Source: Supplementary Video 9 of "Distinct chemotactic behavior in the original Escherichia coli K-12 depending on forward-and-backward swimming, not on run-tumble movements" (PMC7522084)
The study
The authors compare swimming, flagellar filaments and motor behaviour in E. coli K-12 ATCC10798 and W3110. The filament protein FliC differs between them at one residue: lysine 87 in ATCC10798, asparagine in W3110. They test what this difference does.

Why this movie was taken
It shows strain SHU102, which is ATCC10798 with its chromosomal fliC replaced by a wild-type fliC. Live cells in liquid are seen under a conventional fluorescence microscope, in a single panel, in greyscale. In the paper's labelling method, the cell surface and flagellar filaments are biotinylated and stained with Cy3-streptavidin, so bright signal is dye on cells and filaments; we assume this was used here. The printed clock runs from 0.0 to 14.9, with no unit shown (probably seconds, so about 0.05 s per frame over 300 frames). Scale bar 20 µm (top left). No treatment is stated.

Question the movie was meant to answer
How do SHU102 cells swim and change direction, and how are their labelled filaments arranged as they move?

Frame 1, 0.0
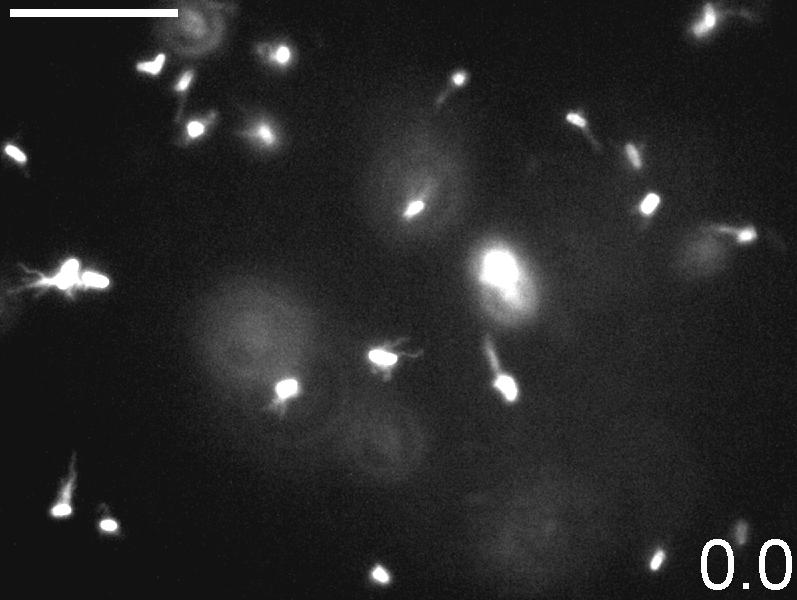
Each E. coli cell here is a rod driven by several flagella rooted around its body. In E. coli generally, a proton-driven rotary motor turns each helical filament, a polymer of FliC, through a flexible hook. When the motors turn counterclockwise, the left-handed filaments wrap into one bundle that pushes the cell forward in a run. When phosphorylated CheY makes some motors turn clockwise, those filaments change helical form and leave the bundle, and the cell tumbles and reorients. FliC residue 87 could affect this by changing filament shape or bundling. SHU102 tests it by putting wild-type fliC, presumably the asparagine version, into the ATCC10798 background.

Many cells already appear to carry a bundle: Cy3 marks a single tapering tail, roughly 4–7 µm long, trailing from one end of the body. Others have separated filaments, such as the mid-field cell with several strands spreading from its body and the pair or cluster near the left edge, which may be dividing or stuck together. Several show no clear filament, through weak labelling, orientation or true absence. Hazy rings are cells far from focus, so the population occupies depth. One frame cannot show rotation, so splayed cells could be tumbling, paused or attached to the glass.

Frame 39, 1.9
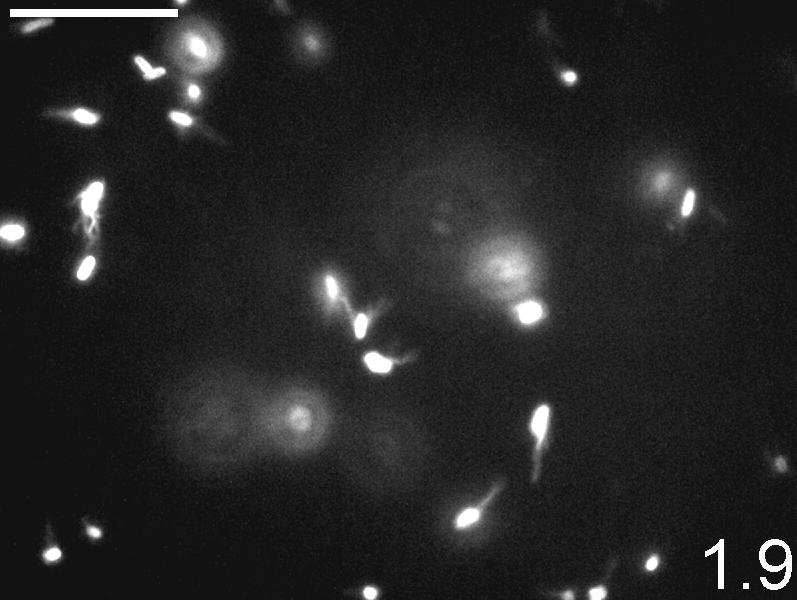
Bundled cells are running while others have their filaments partly or fully apart, so SHU102 visibly uses both states. Below the large bright aggregate, one cell swims body-first at about 9 µm/s, its bundle trailing as it should when pushing. It bends steadily, turning by about 45° before a second tailed cell, rising from another depth, crosses close beside it at about 1.1. It keeps bending the same way afterwards with its tail single, so neither a tumble nor contact is needed; a surface nearby is a likelier cause.

The mid-field cell barely travels. Its strands change angle repeatedly until about 1.4, then gather on one side by 1.9, as expected when clockwise motors return to counterclockwise. E. coli tumbles usually last only tenths of a second, so this one is prolonged or the cell is touching the glass.

A cell approaching from above opens its filaments widely near 0.9 yet keeps advancing at about 8 µm/s, suggesting that only some motors switched.

At the left, the paired bodies have drawn apart with wavy strands between them, favouring tangled filaments over a dividing pair.

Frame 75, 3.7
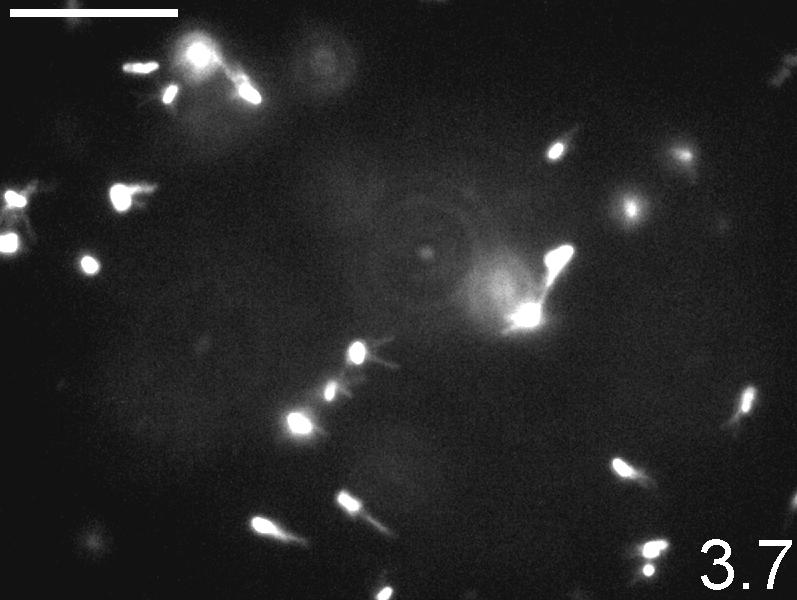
Several runs bend the same way without the filaments spreading, so these SHU102 cells can change heading without a full tumble. Near the upper left, a cell arcs through almost a half-turn at about 10 µm/s, its bundle trailing until two strands part at 3.7. Below, two overlapping cells separate, one probably arriving from another depth. Each has its own bundle and both veer the same way, the leader at about 15 µm/s. Near glass, E. coli typically circles in one sense because body and bundle counter-rotate against the wall, which probably contributes here. The cell below the aggregate passes the bright stationary cell with its bundle still single at 3.7.

The mid-field cell splays again by 2.2, gathers at 2.8 and reopens, so its earlier gathering did not restore a run. Repeated motor switching or surface contact could explain this.

At the left, the pair has parted, so any tangle was temporary. The departing cell travels at about 8 µm/s with filaments fanned behind, so several separate strands can still push.

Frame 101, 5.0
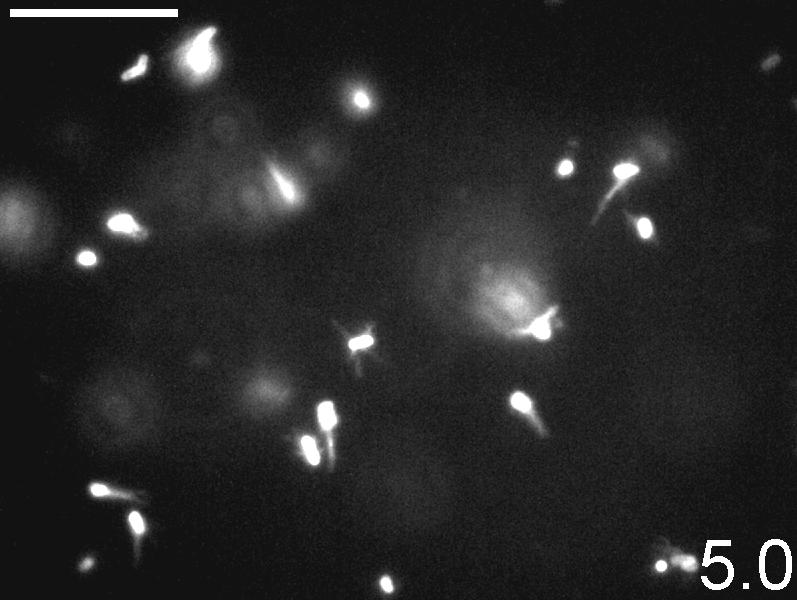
SHU102 cells now show two degrees of unbundling: brief loosening that spares the run, and fuller splaying that redirects or halts it. Near the upper left, the cell that arced does not recover its run. Its parted strands spread on several sides by 3.9, draw together briefly near 4.3, then splay again, and it slows to about 5 µm/s before staying nearly in place. A different cell, emerging beside the bright stationary one, keeps one bundle from 3.9 and runs on at about 11 µm/s.

The cell leaving the aggregate loosens its bundle at 4.1–4.7 as it meets a neighbour, then has one main tail by 4.8 while still advancing at about 10 µm/s. One motor may have reversed briefly, or contact disturbed the bundle.

The cell near the right edge looks more like a classic tumble: its filaments form a V at 3.8–4.2, its body swings sharply by 4.3, and it exits along the new heading by 4.5.

Below, one runner bends from leftward to upward with its bundle single throughout; nearby runners curve in the same sense, supporting surface-induced circling. The mid-field cell turns its body with strands splayed from both sides but stays put, favouring surface attachment.

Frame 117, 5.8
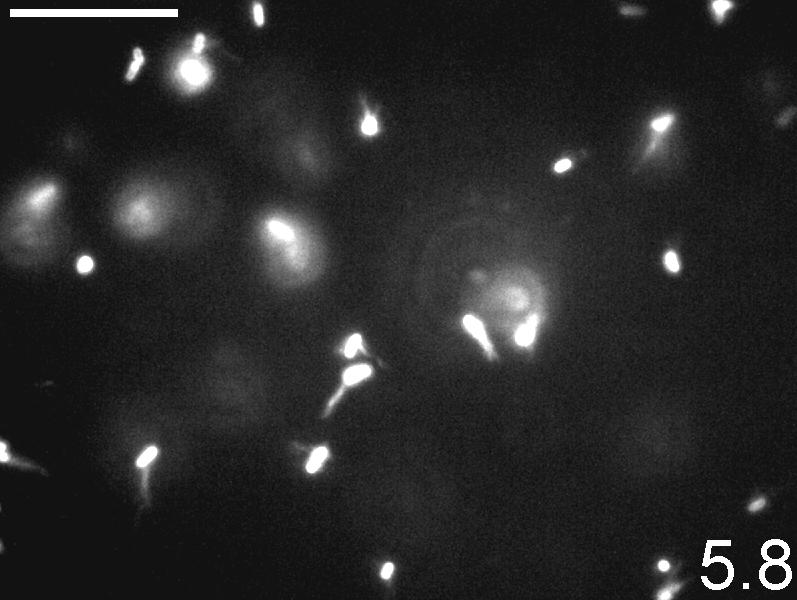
Running SHU102 bodies wobble around bundles that stay mostly single. The runner at the lower left swings its body left, right, left and right again while its bundle keeps trailing behind it, as it rises at about 10 µm/s. The runner nearing the mid-field cell lies almost across its bundle at 5.4, then realigns by 5.5 and keeps advancing. Bundle rotation must be balanced by body counter-rotation, so a body tilted off the thrust axis probably swings this way. In other E. coli the body rolls many times a second, too fast to count here, so a body swing alone is no evidence of a tumble.

The cell heading for the aggregate runs nearly straight at about 12 µm/s even though a short side strand shows beside its main tail until about 5.2, whereas the splayed cell there shifts only about 2 µm. This fits thrust depending on most filaments sharing a bundle, not on every one doing so. The mid-field cell still pivots in place, while the stalled cell at the left, which had arced earlier, turns and leaves focus, so it was probably free and moving in depth.

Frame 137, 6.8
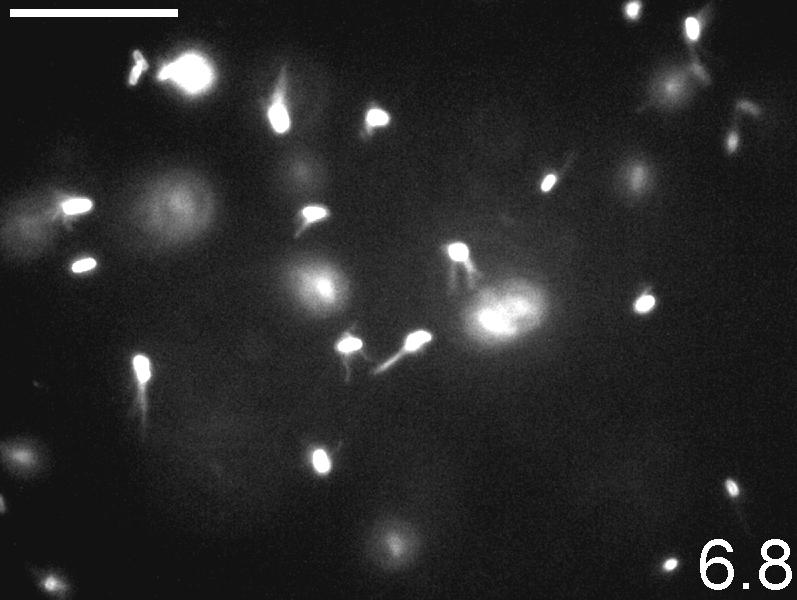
One stalled SHU102 cell rearranges its filaments here without starting a run. Beside the aggregate, the splayed cell that has barely travelled for over a second has its strands mostly above the body at 5.8, throws short ones out in several directions at 5.9–6.1, and has them gathered into one tail at the opposite side by 6.3. This takes about 0.3 s and fits motors switching between clockwise and counterclockwise. It then blurs with little sideways travel, so either it moves off in depth or the gathering restored little thrust; no run is seen before or after, so this is not a whole tumble.

Its neighbour rises at about 10 µm/s with a tight bundle until a side strand appears at 6.6, then opens into separate strands at 6.7–6.8. Whether it will tumble or only loosen briefly is not yet clear.

The runner beside the mid-field cell passes at about 8 µm/s with its bundle single, so a close pass need not unbundle a cell. That weakens contact as a general cause of loosening. The mid-field cell keeps turning with little travel, as expected if it is held to the glass.

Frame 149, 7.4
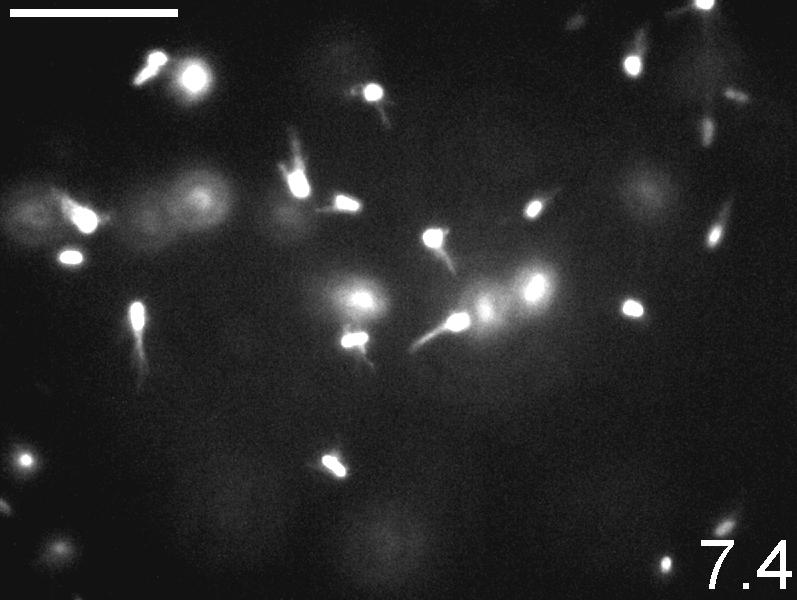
The open cell right of centre goes on to tumble instead of loosening briefly, which settles the earlier doubt. Strands splay on opposite sides of its body at 6.9, most gather by 7.0, but a side strand reappears at 7.1 and the body slows to about 4 µm/s until 7.2. It then moves off leftward at roughly 8 µm/s, having been rising before, with a main tail behind it and a short strand still apart at 7.4. Probably one motor stayed clockwise, or reversed again, while the others rebuilt enough of a bundle to push.

The cell swimming down from the upper left shows milder unbundling: a side strand opens at 7.3, yet it keeps advancing at about 14 µm/s, as if most motors still drive the main bundle.

The runner past the mid-field cell swings its body sharply upward at 6.9 and realigns by 7.0 with its tail single, again fitting wobble. The mid-field cell still pivots without travelling.

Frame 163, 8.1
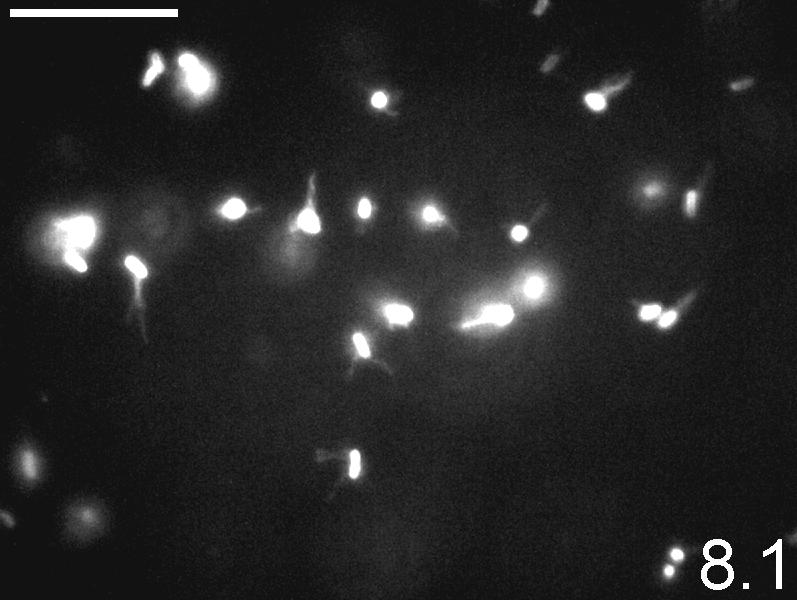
Mild unbundling in these SHU102 cells can deepen into a stall. The cell from the upper left covers about 11 µm/s until 7.7, but its side strands keep opening and it then slows to about 4 µm/s. It has one main tail again at 8.1 without having sped up, probably because successive motors switched and bundle thrust was lost before it could be rebuilt.

At the left, a cell throws separate wavy strands over a wide arc at 7.5–7.7 and barely travels, as expected if most filaments left the bundle. The reoriented cell right of centre slows to about 4 µm/s as its tail swings and it blurs, so its new run was short or turned into depth.

Tight bundles still give the fastest runs: one cell on the right descends at about 17 µm/s with a single tail. The riser at the left forks its tail by 7.7 yet continues at about 8 µm/s, so a run can outlast partial loosening, at least for some tenths of a second.

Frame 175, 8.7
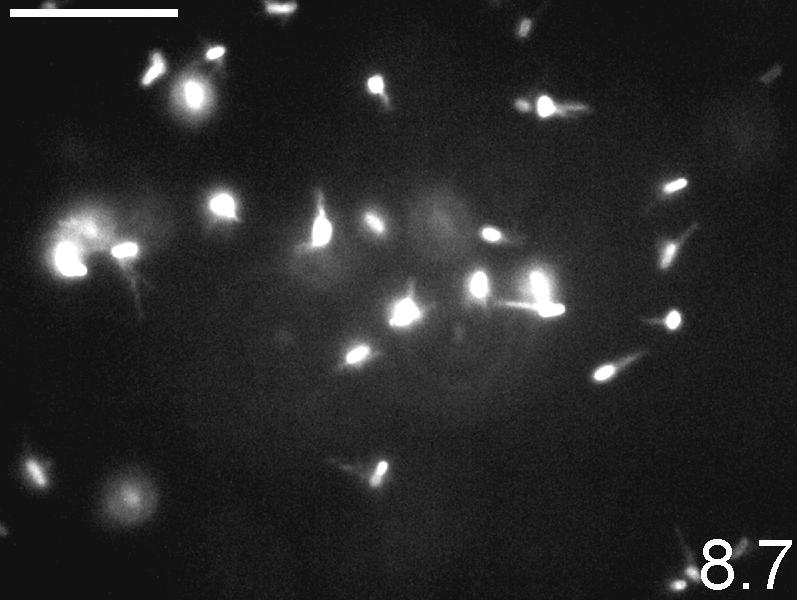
Partial unbundling does progress in some of these SHU102 cells. The forked riser at the left climbs at about 8 µm/s until 8.4, then turns its body across its tail and nearly stalls as its strands spread. More motors probably turned clockwise, leaving too few filaments for coordinated thrust. Left of centre, the cell that stalled after its fast descent opens its tail into several strands by 8.4 and regathers most by 8.7, with a side strand still apart: rebundling need not restore a run.

Tight bundles keep running. The cell crossing right of centre advances at about 10 µm/s while its body swings across its axis twice, its tail staying single, again favouring wobble over a tumble. On the right, two cells pass closely and one runs on at about 16 µm/s with a single tail, further weakening contact as a general trigger. Above them, a runner's tail parts into two strands while it keeps about 10 µm/s.

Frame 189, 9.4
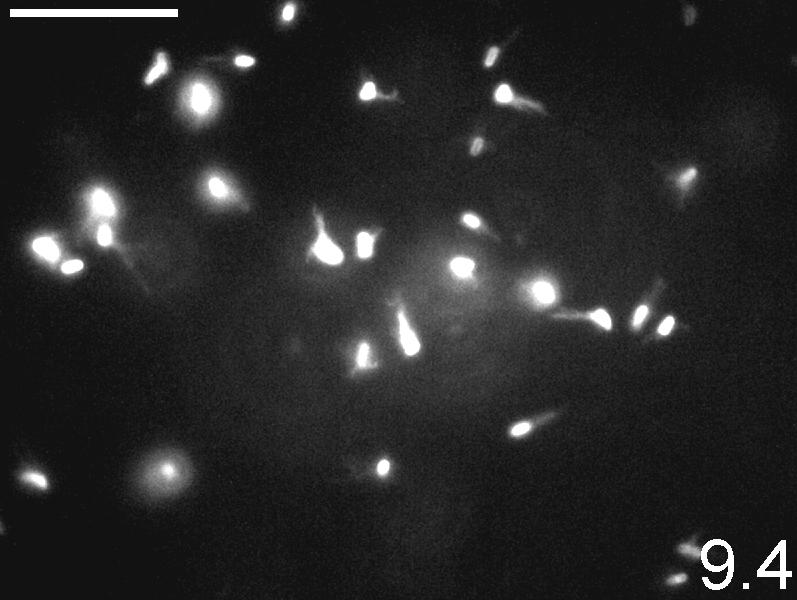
SHU102 cells rebuild and lose bundles side by side here, without a shared moment of switching. At mid-field, a splayed cell draws its strands to one side by 8.9, merges them into one tail by 9.1 and moves off body-first at about 5 µm/s. This fits clockwise motors returning to counterclockwise, so here regathering does restore slow movement, unlike in the cell left of centre, which fans strands again at 9.0 and shifts only about 2–3 µm.

Its neighbour to the right does the reverse: it rises at about 10 µm/s with a tail below until 8.9, then turns crosswise, shows only short strands at 9.1–9.3 and slows. This is probably a tumble, although a filament pointing into depth could also look short.

Tight bundles still carry runs. The wobbling runner swings its body repeatedly yet advances at about 9 µm/s, and the lower-right runner holds about 17 µm/s. The runner above with the parted tail largely regathers it while slowing to about 7 µm/s, so that loosening stayed mild.

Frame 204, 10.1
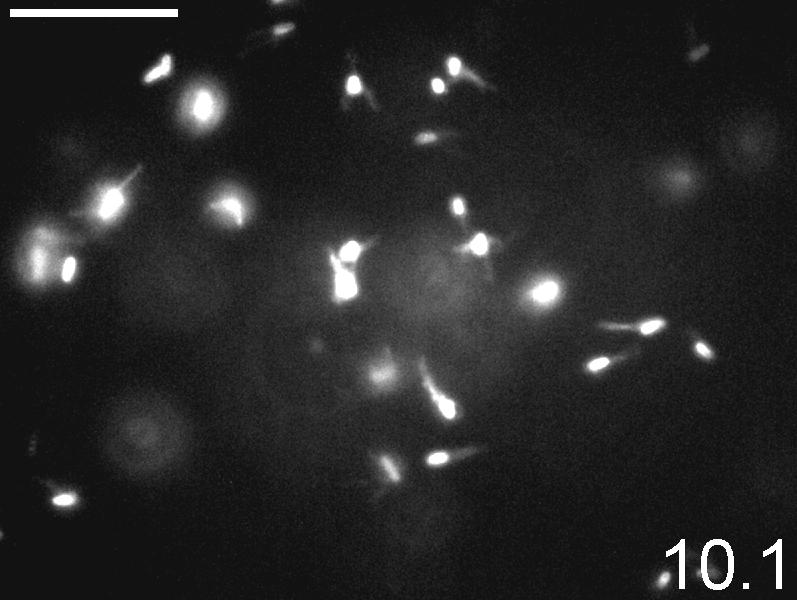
SHU102 cells keep running through close passes, while a nearby cell pauses and sets off in a new direction. At the right, two bundled runners skim past each other at 9.6–9.8 and continue at roughly 9–11 µm/s with single tails. Two more overlap near the top and separate by 10.1 without stopping. This again weakens contact as a general trigger for unbundling. The third cell of the right-hand group hardly moves until about 9.7, then leaves at around 13 µm/s with a short tail behind it, probably completing a tumble.

At mid-field, the large cell that stalled at 7.7 still has not resumed its run. Its tail opens into several strands from 9.5, and it advances at about 6 µm/s, so its filaments probably retain some coordinated thrust. The cell touching it swings through a wide angle but shifts only about 2 µm. The upper-centre cell likewise stays nearly put as its filaments change sides. Fast runs remain tightly bundled: the lower runner covers about 15 µm/s.

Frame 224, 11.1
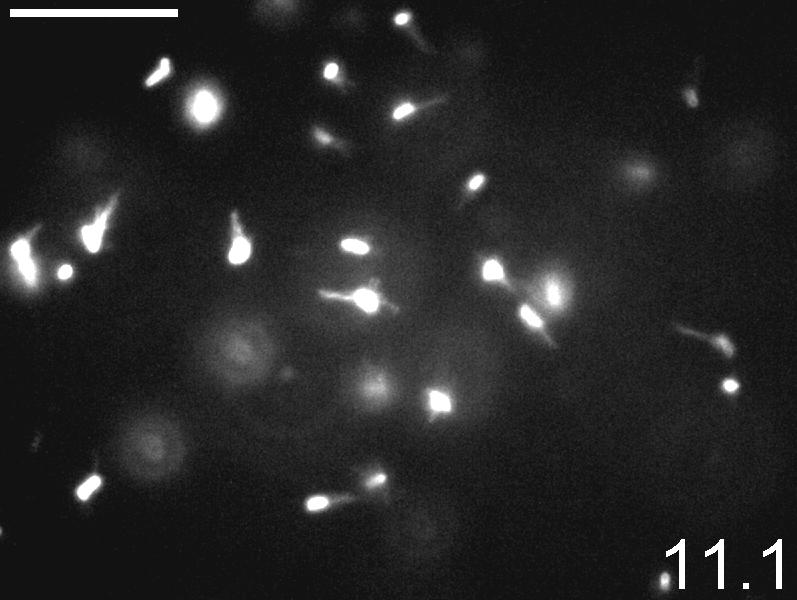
Several SHU102 cells return from pauses to runs here, as expected when clockwise motors revert to counterclockwise and the bundle re-forms. At the left, a cell throws strands from several sides at 10.6, gathers them behind it from 10.8 and moves off body-first at about 8 µm/s. The upper-centre cell, nearly still with strands apart at 10.1, also leaves after 10.8 at about 10 µm/s, so it was not stuck. Near it, a paused cell sets off after 10.6 at about 9 µm/s with a single tail.

Below mid-field, a single-tailed cell does the reverse: its tail opens from 10.3, it stalls, and its short strands lie on the opposite side by 11.0, a prolonged tumble without recovery so far. The lower runner crosses a splayed cell yet keeps one tail at about 15 µm/s, so contact again need not unbundle it. The mid-field pair draws apart, but both still travel little and the larger cell has strands on opposite sides at 11.1; whether touching had slowed them is open.

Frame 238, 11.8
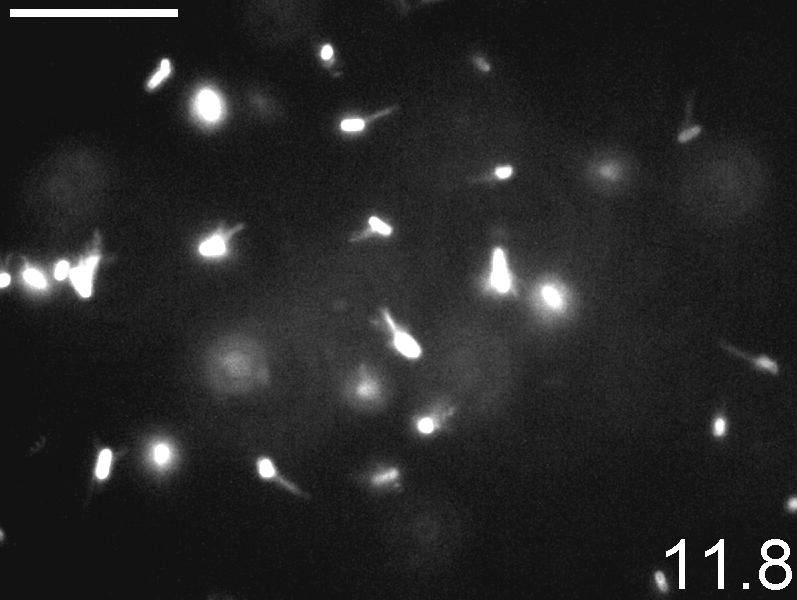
Several SHU102 cells leave long pauses as their filaments regather, probably because clockwise motors revert to counterclockwise. The large mid-field cell has strands on opposite sides until 11.2, draws them behind its body by 11.4 and merges most into one broad tail by 11.8. It departs body-first at about 10 µm/s, ending a pause of some 3.5 s since it stalled at 7.7, so it was not permanently stuck. Its former partner turns sharply, shows a tail from 11.6 and also moves away, at about 5 µm/s. Both recover shortly after separating, so touching may have slowed them, although independent motor switching would look the same.

Below mid-field, the prolonged tumble ends: the cell leaves after 11.5 at about 8 µm/s with strands still spread behind, so thrust returns before tight bundling. Left of centre, another cell fans its filaments from 11.2 and regathers most on a different side by 11.8, a roughly half-second tumble with reorientation.

The lower runner instead curves at about 11 µm/s with its tail single, turning without unbundling.

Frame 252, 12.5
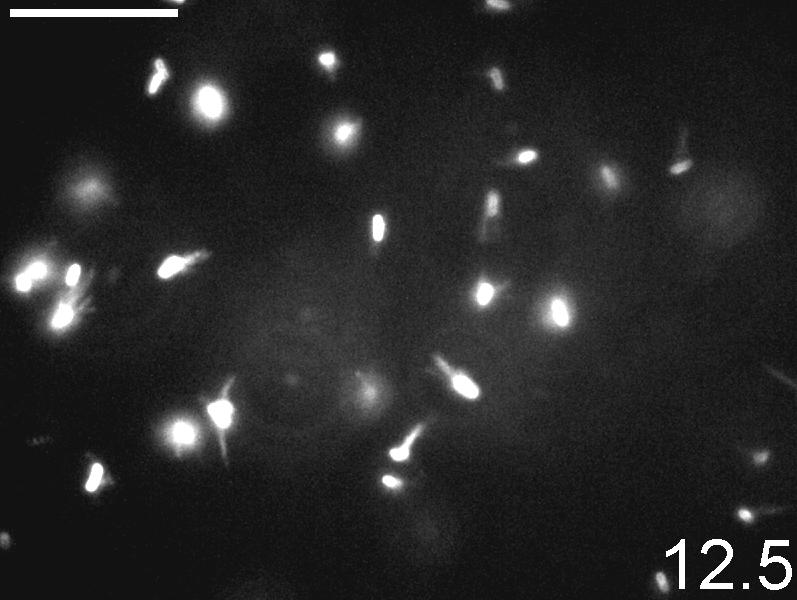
Rebundling SHU102 cells sustain runs here, and full thrust does not require every filament in one bundle. The large mid-field cell advances at about 12 µm/s although its tail forks from 11.9 to 12.3; most strands have merged by 12.4, so the pause has become a real run. Below it, the cell that left its prolonged tumble with spread strands has one tail by 12.5, yet travels at only about 6 µm/s.

At the left cluster, one cell moves away at roughly 5–6 µm/s with several wavy strands fanned behind, probably still turning counterclockwise in part but poorly bundled.

At the lower left, a cell rising into focus from another depth meets the curving runner. The opposite tails at 12.5 therefore belong to two overlapping cells, not one tumbling cell. Right of centre, one elongated shape likewise resolves into two cells: the upper runs off at about 9 µm/s with its tail trailing, while the lower stays nearly put with side strands.

